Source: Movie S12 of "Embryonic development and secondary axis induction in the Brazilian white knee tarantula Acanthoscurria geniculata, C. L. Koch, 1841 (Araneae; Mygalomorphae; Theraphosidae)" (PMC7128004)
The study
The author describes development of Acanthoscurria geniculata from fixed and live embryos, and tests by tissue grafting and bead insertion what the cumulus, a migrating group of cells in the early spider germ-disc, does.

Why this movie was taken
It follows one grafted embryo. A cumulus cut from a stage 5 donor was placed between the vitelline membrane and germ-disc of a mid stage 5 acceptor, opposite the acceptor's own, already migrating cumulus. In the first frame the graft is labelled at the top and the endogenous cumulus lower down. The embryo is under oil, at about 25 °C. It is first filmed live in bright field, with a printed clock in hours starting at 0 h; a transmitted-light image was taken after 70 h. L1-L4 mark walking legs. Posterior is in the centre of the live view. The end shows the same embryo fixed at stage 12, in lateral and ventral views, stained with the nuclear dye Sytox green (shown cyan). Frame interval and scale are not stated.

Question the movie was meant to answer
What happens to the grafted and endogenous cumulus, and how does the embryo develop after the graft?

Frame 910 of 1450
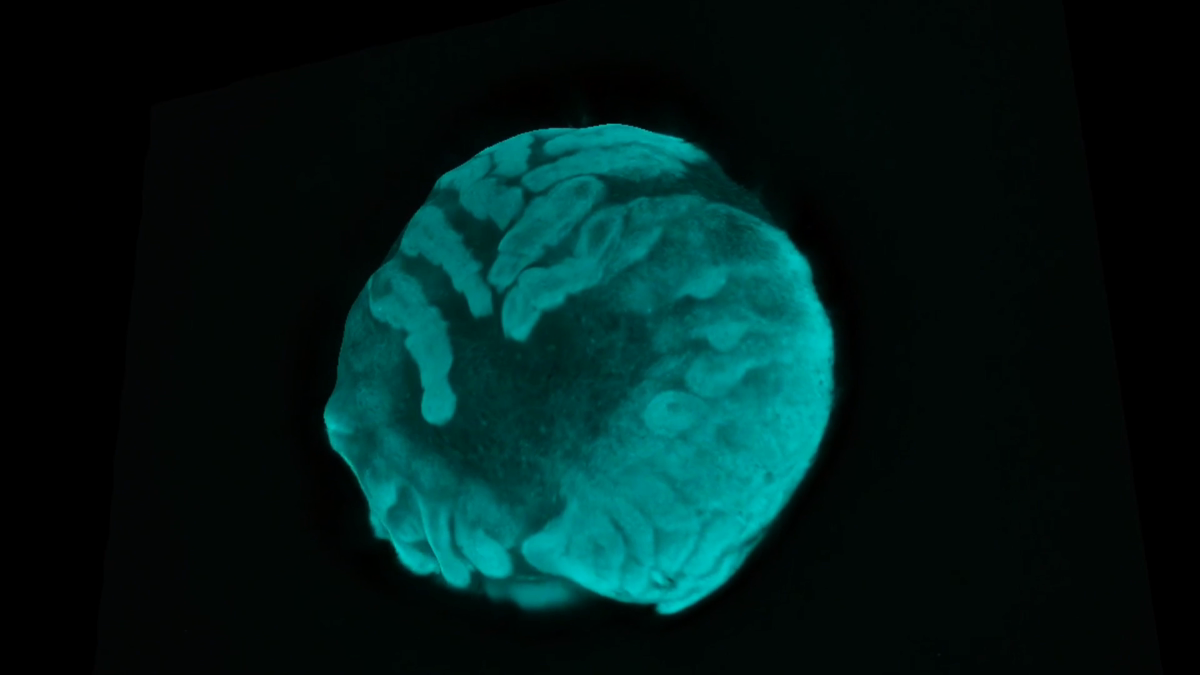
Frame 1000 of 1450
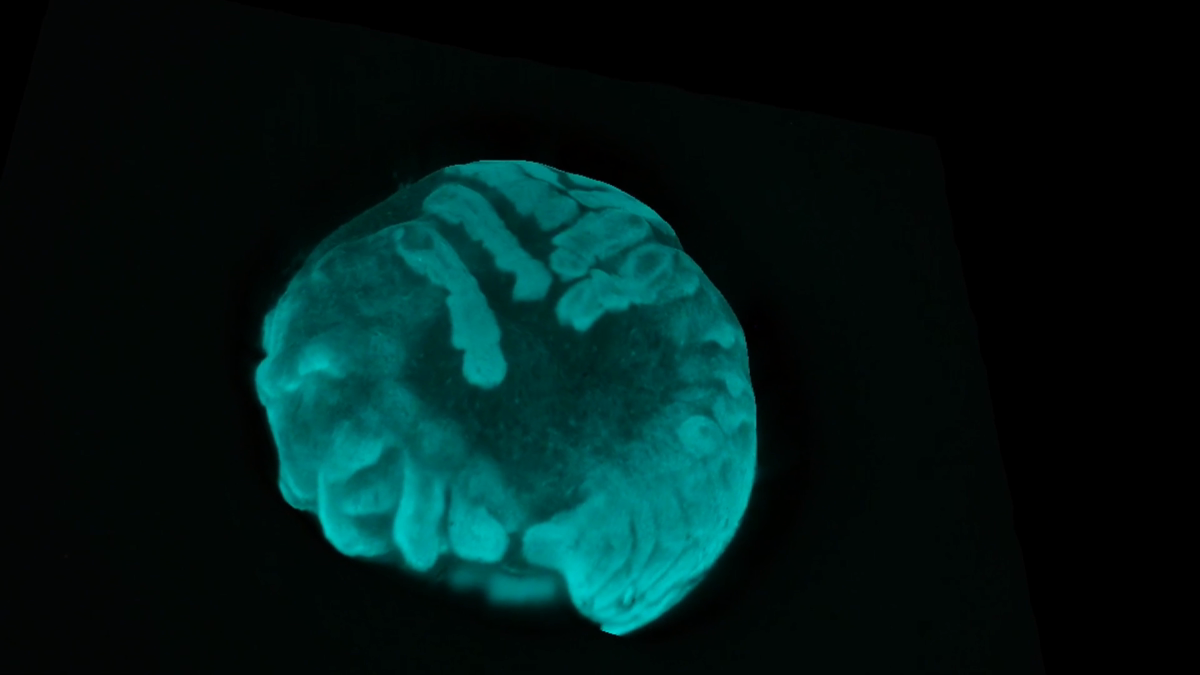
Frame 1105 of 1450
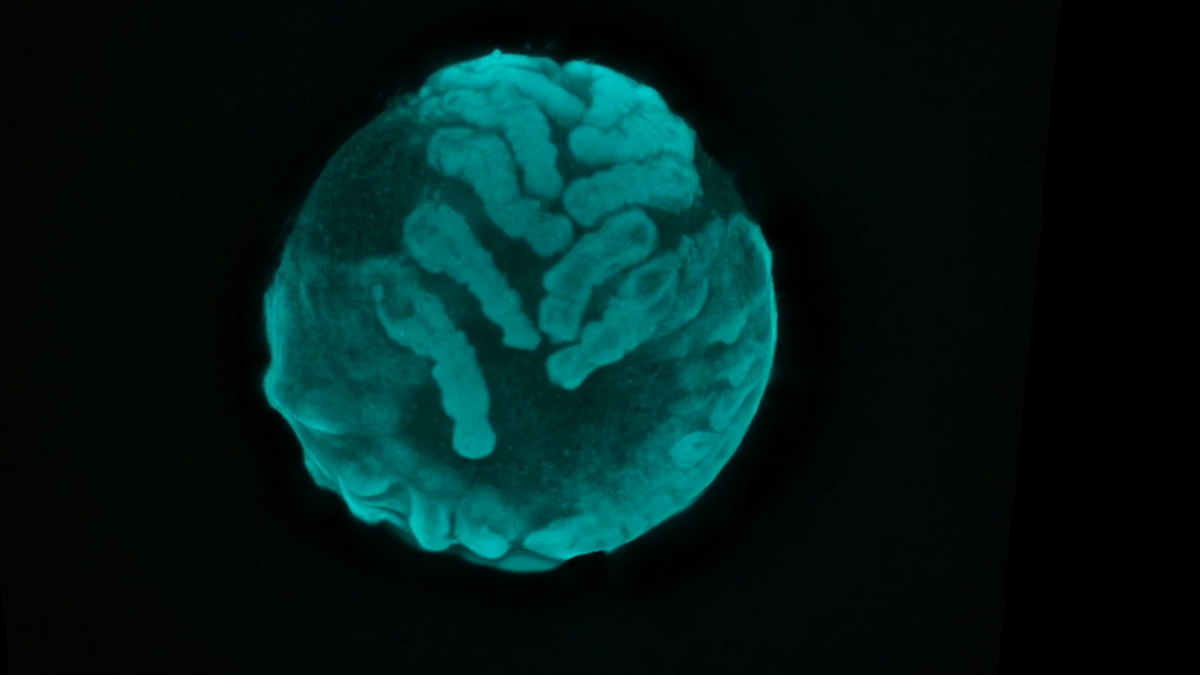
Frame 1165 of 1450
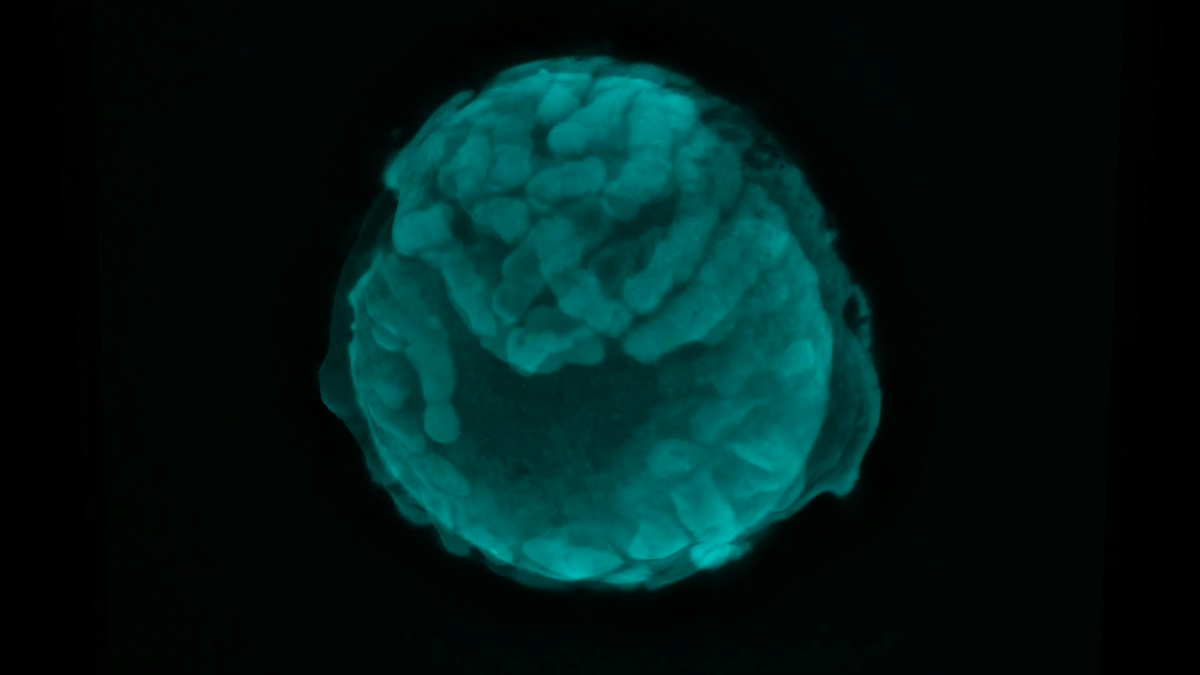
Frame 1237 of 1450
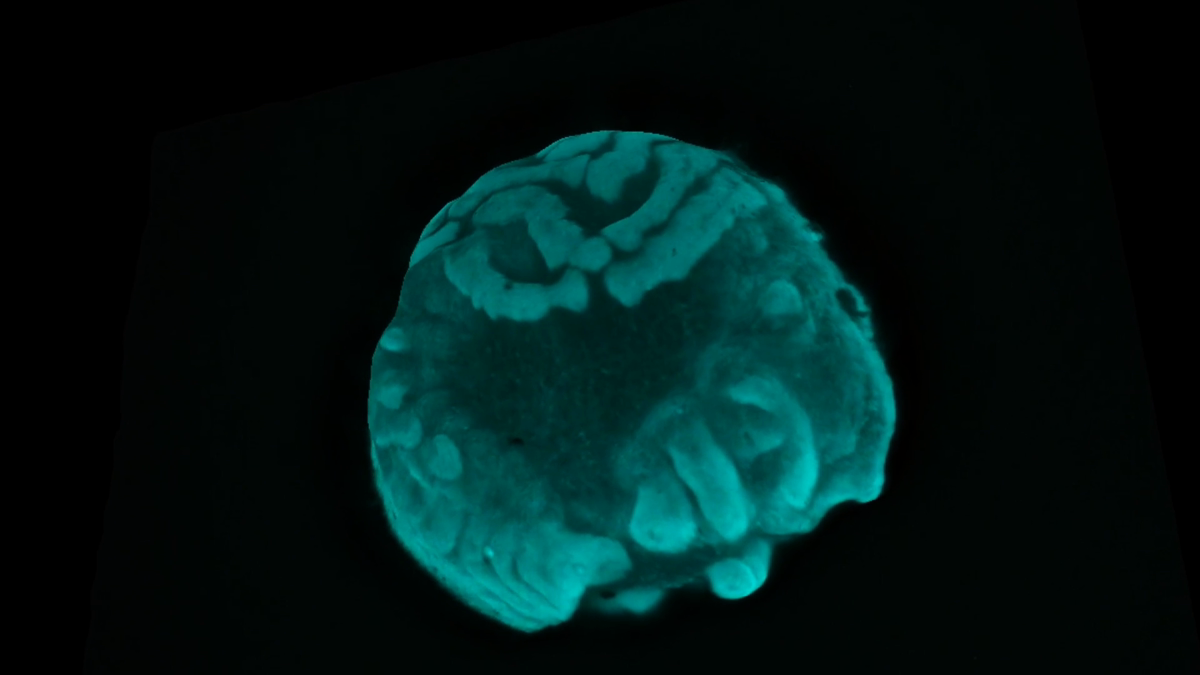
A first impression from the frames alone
Each axis has one orderly and one misshapen half-opisthosoma, and the misshapen halves face the same dorsal side. Seen: in the first ventral axis one flank carries small serial buds and fine bands, while the other carries thick lobes between deep clefts (910-1036). In the second axis the arrangement is mirrored: one flank has four neat buds and nested bands, the other has a bud, a curved ridge around a hollow, a finger-like lobe and a blunt block (1201-1336). In a head-to-head twin joined at the posterior, mirrored halves border one shared dorsal field. Inference: the fault follows a dorsal field, not a body axis. The dorsal signal from one cumulus may have been enough to split the germ band but too weak, late or misplaced to let the flank spread dorsally, so segments formed and then buckled. Graft injury or poor attachment to the yolk on that side would look the same. The legs in front are largely spared, so the problem is regional.

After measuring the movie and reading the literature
Spider twins share one neat, one malformed abdomen
In one tarantula embryo split into two by a tissue graft, one half-abdomen of each twin is misshapen and the two faulty halves pair up as one faulty abdomen, which the paper itself shows and attributes to unequal sharing of the tail growth zone.

The cause of this deformity is untested: no growth-zone marker, no sham graft and only one complete twin are on film. What can be checked is the shape, and the paper already reports it.

A cumulus grafted opposite the host's own can split a spider germ-disc into two embryos facing away from each other and joined at the tail. The first reader noticed that each twin ends with one neat and one misshapen half-abdomen, reversed between twins.

The observation is right in 2 of 2 axes of this 1 embryo. In twin I the right flank carries small serial buds and nested bands while the left is thrown into lobes and clefts. In twin II the sides are swapped, and its mirror image resembles twin I. The orderly halves appear to meet in one opisthosoma in the lateral view. Normal stage 12 embryos have matching halves. A texture measure separated the flanks only weakly, and one edge measure of four went the other way, so this rests on shape.

The geometric inference is largely sound. In a tail-to-tail twin each shared opisthosoma is built from one half of each twin, so two faulty halves facing one dorsal side amount to one faulty opisthosoma. The suggested cause, a weak or late dorsal signal, is not supported: the author describes the ectopic dorsal field as very similar to the endogenous one, and imperfect induction elsewhere gave fused limbs and one normal-looking opisthosoma. It has not been ruled out by experiment.

The source paper shows stills of this embryo in Figure 8c-e, with the malformed opisthosoma marked by an asterisk. Its text says one duplicate probably took over most of the segment addition zone, and that such mis-patterning was frequent, without a count. Figure 10b draws the separation, and Figure 8j,m shows another twin with a small second opisthosoma.

Which side loses is not stated in the passages read. In the live part, central tissue moves toward the host's own cumulus side by 28-37 pixels between about 25 and 69 h, against less than 5 for a landmark, and lumps lie toward the graft at 69-70 h. But the tissue returns 44-46 pixels by 106 h, and the fixed twins could not be matched to the live ones. That stays a guess.

Verdict: a real feature, correctly seen, already figured and explained by the author. One-sided injury remains a lesser possibility.

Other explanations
1) Weak, late or misplaced dorsal signal on one side (first reader). For: the paper says graft amount, timing and position affect how perfect twinning is. Against: for this twin it describes the ectopic field as very similar in size and shape to the endogenous one, and imperfect induction elsewhere gave fused prosomal limbs and a single wild-type-looking opisthosoma. Not tested in this embryo. About 15%. 2) Graft injury or poor yolk attachment on one side. For: the graft was clamped under the vitelline membrane on one side; no sham cumulus graft is reported in the passages read. Against: legs are orderly on both sides and the defect is posterior, away from the graft at the disc rim. Not tested. About 10%. 3) Fixation damage or collapse. For: the specimen has dents and torn edges. Against: discrete smooth lobes, similarly arranged in both halves. About 5%. 4) Chance placement of two independent half defects: one embryo cannot exclude it statistically; the mirror resemblance makes it unlikely (included in the above uncertainty).

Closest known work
Nearest, opened: PMC7128004 (source paper) - same embryo, same observation, same one-opisthosoma reading, with an explanation; differs only in not assigning the defect to the graft or host side in the passages read. Opened by keyword passages: PMC7128006 (Oda et al. 2019) - reviews Holm's 1952 cumulus grafts in Agelena and reports Hasarius graft twins; same kind of twin, no malformed shared opisthosoma in the passages read. Seen in search only, not opened: PMC5574703 (Ets4 and cumulus, Parasteatoda); PMC10493090 and PMC8174146 (temperature-induced spider deformities, different cause). Holm 1952 was not available. Left as new: nothing established; only the untested question of which side loses.

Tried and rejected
Texture and edge contrast of the flanks: small, box-dependent, edge mean reversed in 1 of 4 frames; not used as proof. Assigning the malformed side by chirality: fits either side unless fixed twins are matched to live twins, and the crossfade does not show that. Optical flow as evidence of takeover: the method recovered a synthetic 3 px shift, but the drift reverses later; the first draft of this report also wrongly gave 43 px for frames 148-330, which is the total from frame 60. S13 and S10 as repeats: not comparable.

